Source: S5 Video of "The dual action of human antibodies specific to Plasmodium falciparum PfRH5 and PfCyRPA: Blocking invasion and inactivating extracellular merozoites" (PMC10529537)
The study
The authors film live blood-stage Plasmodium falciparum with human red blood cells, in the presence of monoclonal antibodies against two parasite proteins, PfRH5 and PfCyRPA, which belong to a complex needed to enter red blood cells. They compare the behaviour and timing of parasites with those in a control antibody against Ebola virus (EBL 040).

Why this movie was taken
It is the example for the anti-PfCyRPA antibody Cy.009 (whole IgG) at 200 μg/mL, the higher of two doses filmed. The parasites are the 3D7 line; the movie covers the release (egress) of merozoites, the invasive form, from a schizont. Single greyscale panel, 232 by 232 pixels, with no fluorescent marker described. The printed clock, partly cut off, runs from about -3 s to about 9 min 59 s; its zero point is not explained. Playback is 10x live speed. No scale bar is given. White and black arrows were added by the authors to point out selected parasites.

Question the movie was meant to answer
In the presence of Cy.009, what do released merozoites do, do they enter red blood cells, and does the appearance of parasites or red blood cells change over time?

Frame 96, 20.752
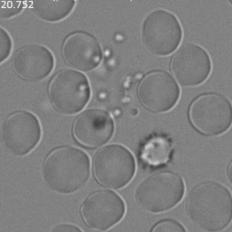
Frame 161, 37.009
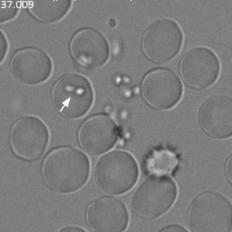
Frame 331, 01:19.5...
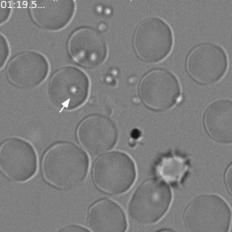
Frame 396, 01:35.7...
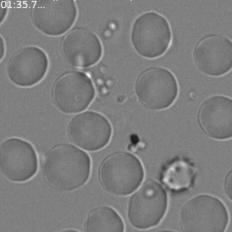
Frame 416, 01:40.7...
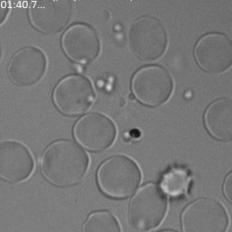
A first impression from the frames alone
One merozoite probably enters only at about 85 s, after long, shifting contact. Seen: one or two refractile merozoites stay over this cell from about 29 s and keep moving relative to it. At 84.5-86 s the remaining one vanishes within about a second and leaves a small ring-like spot. The cell later crenates, widens again and keeps a ring for the rest of the film. Other work: pre-invasion normally averages about 9-13 s. Inference: anti-PfCyRPA at 200 μg/mL may slow, rather than abolish, the step before tight-junction formation, letting an occasional parasite escape. The entry itself is not resolved, and the successful parasite may have arrived later than the first one seen.

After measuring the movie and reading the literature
Malaria parasite probably entered before 85 seconds
In this one film a malaria parasite does enter the marked red cell despite the antibody, probably several seconds before the bright spot over it vanishes at 85 s, and the antibody-caused delay itself is already measured in the source paper.

What could not be tested comes first. Following each merozoite frame by frame, or in depth, would be needed to time this entry. The decoded film keeps one frame per 1.25 s in one plane, so neither is possible, and no matched control entry was timed by me. Everything below concerns one invasion in one cell of one movie.

A merozoite normally deforms a red cell, rests briefly, sinks in over about ten seconds and then lies inside as a faint body. The first reader saw merozoites linger on the arrowed cell and thought one entered at about 85 s.

The crowding is real: one to four bright merozoites sit over the cell, shifting and merging, from before 27 s to 84.5 s. The last is gone at 85.75 s and a small ring-like mark is left. Later the cell outline becomes angular and a dark body lies inside.

Entry at that moment is doubtful. A template of the mark finds it, beside the still-bright merozoite, in 2 of the 4 preceding frames, at 80.75 and 82.0 s. Before that, a second spot stayed near the same place from about 65 s and faded between 72 and 74.5 s. I think this second merozoite entered at roughly 70-76 s, while a bystander covered it and then left. Against this, the same template also passes in 7 of 127 control frames, 5 of 54 on this very cell, the other 2 of 4 frames fail, and the position is off by 2-4 pixels. I put entry by 81 s at 0.72. The bystander's departure is inferred from a bright spot at the cell rim. First contact by the successful parasite is unknown.

The cause is untested here. That Cy.009 slows, without abolishing, the step before tight-junction formation is the source paper's own conclusion, from several events: the wait between deformation and entry is 4.2 s at 60 μg/mL and 9.9 s at 200 μg/mL, against 1.8 s in control. The authors mark this event as a successful invasion and plot two contact-to-entry times at this dose. Control pre-invasion in the paper averages about 40 s, so the first reader's 9-13 s comparison, from another study, overstates the contrast. One of four other movies opened, S6, shows a clear late entry, already described in its legend. Slowing by an anti-PfRH5 antibody was published earlier.

What is left is a caution for one crowded cell: the vanishing of a bright merozoite may not mark the moment of entry.

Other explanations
1. Entry at about 75-86 s by the last bright merozoite itself (first reader), the earlier mark being something else. For: disappearance and clear ring are adjacent in time; the authors' arrow stays until frame 356. Against: the spot stays fully bright to 84.5 s (LoG 44), shifts about 5 px and vanishes within 1.25 s; mark in 2 of 4 earlier frames. About 0.17.
2. The mark at 80.75-82 s is a halo, compression noise or a dim merozoite. For: 7 of 127 control frames pass the same cut-off. Against: two consecutive frames at nearly the right place. About 0.25 for the mark itself; if so, entry time is open anywhere from about 70 to 86 s.
3. Two parasites entered. Against: one obvious intracellular body afterwards. About 0.03.
4. One parasite in continuous contact from 29 s. Cannot be tested here: two to four merozoites merge. (Probabilities overlap and are not exclusive.)

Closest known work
Nearest: PMC10529537 (source; opened at the relevant passages): same antibody, dose and movie, same conclusion of a dose-dependent delay with occasional successful entry. Left as new: only the probable re-timing of one event and the caution about an overlying merozoite.
PMC6602525 (opened in passages): anti-PfRH5 R5.011 makes invasion about three-fold slower; different target.
PMC4344246 (opened in passages): source of 9-13 s pre-invasion and 10-11 s internalisation; no antibody in those figures.
PMC9712106 (opened in passages): PCRCR function by lattice light-sheet; no Cy.009 in the passages read.
Not opened, search summaries only: PMC8383283, PMC5349848, PMC6594224, PMC10569788.

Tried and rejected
A large-window ring correlation was too permissive (pre-entry frames up to 0.75) and was replaced by a local masked template. My first statement that earlier frames give no comparable match held only for frames 291-331; the wider halo control found 7 passing frames of 127, so I lowered the probability from 0.88 to 0.72. Splice or exposure change rejected: no duplicate frames, largest jumps lie outside the interval, mean brightness 124.5-126.1 over frames 301-396. Tracking one merozoite from 29 s abandoned because spots merge. Not done: the same fading and ring test on a known entry in S1 (no positive control for the re-timing).

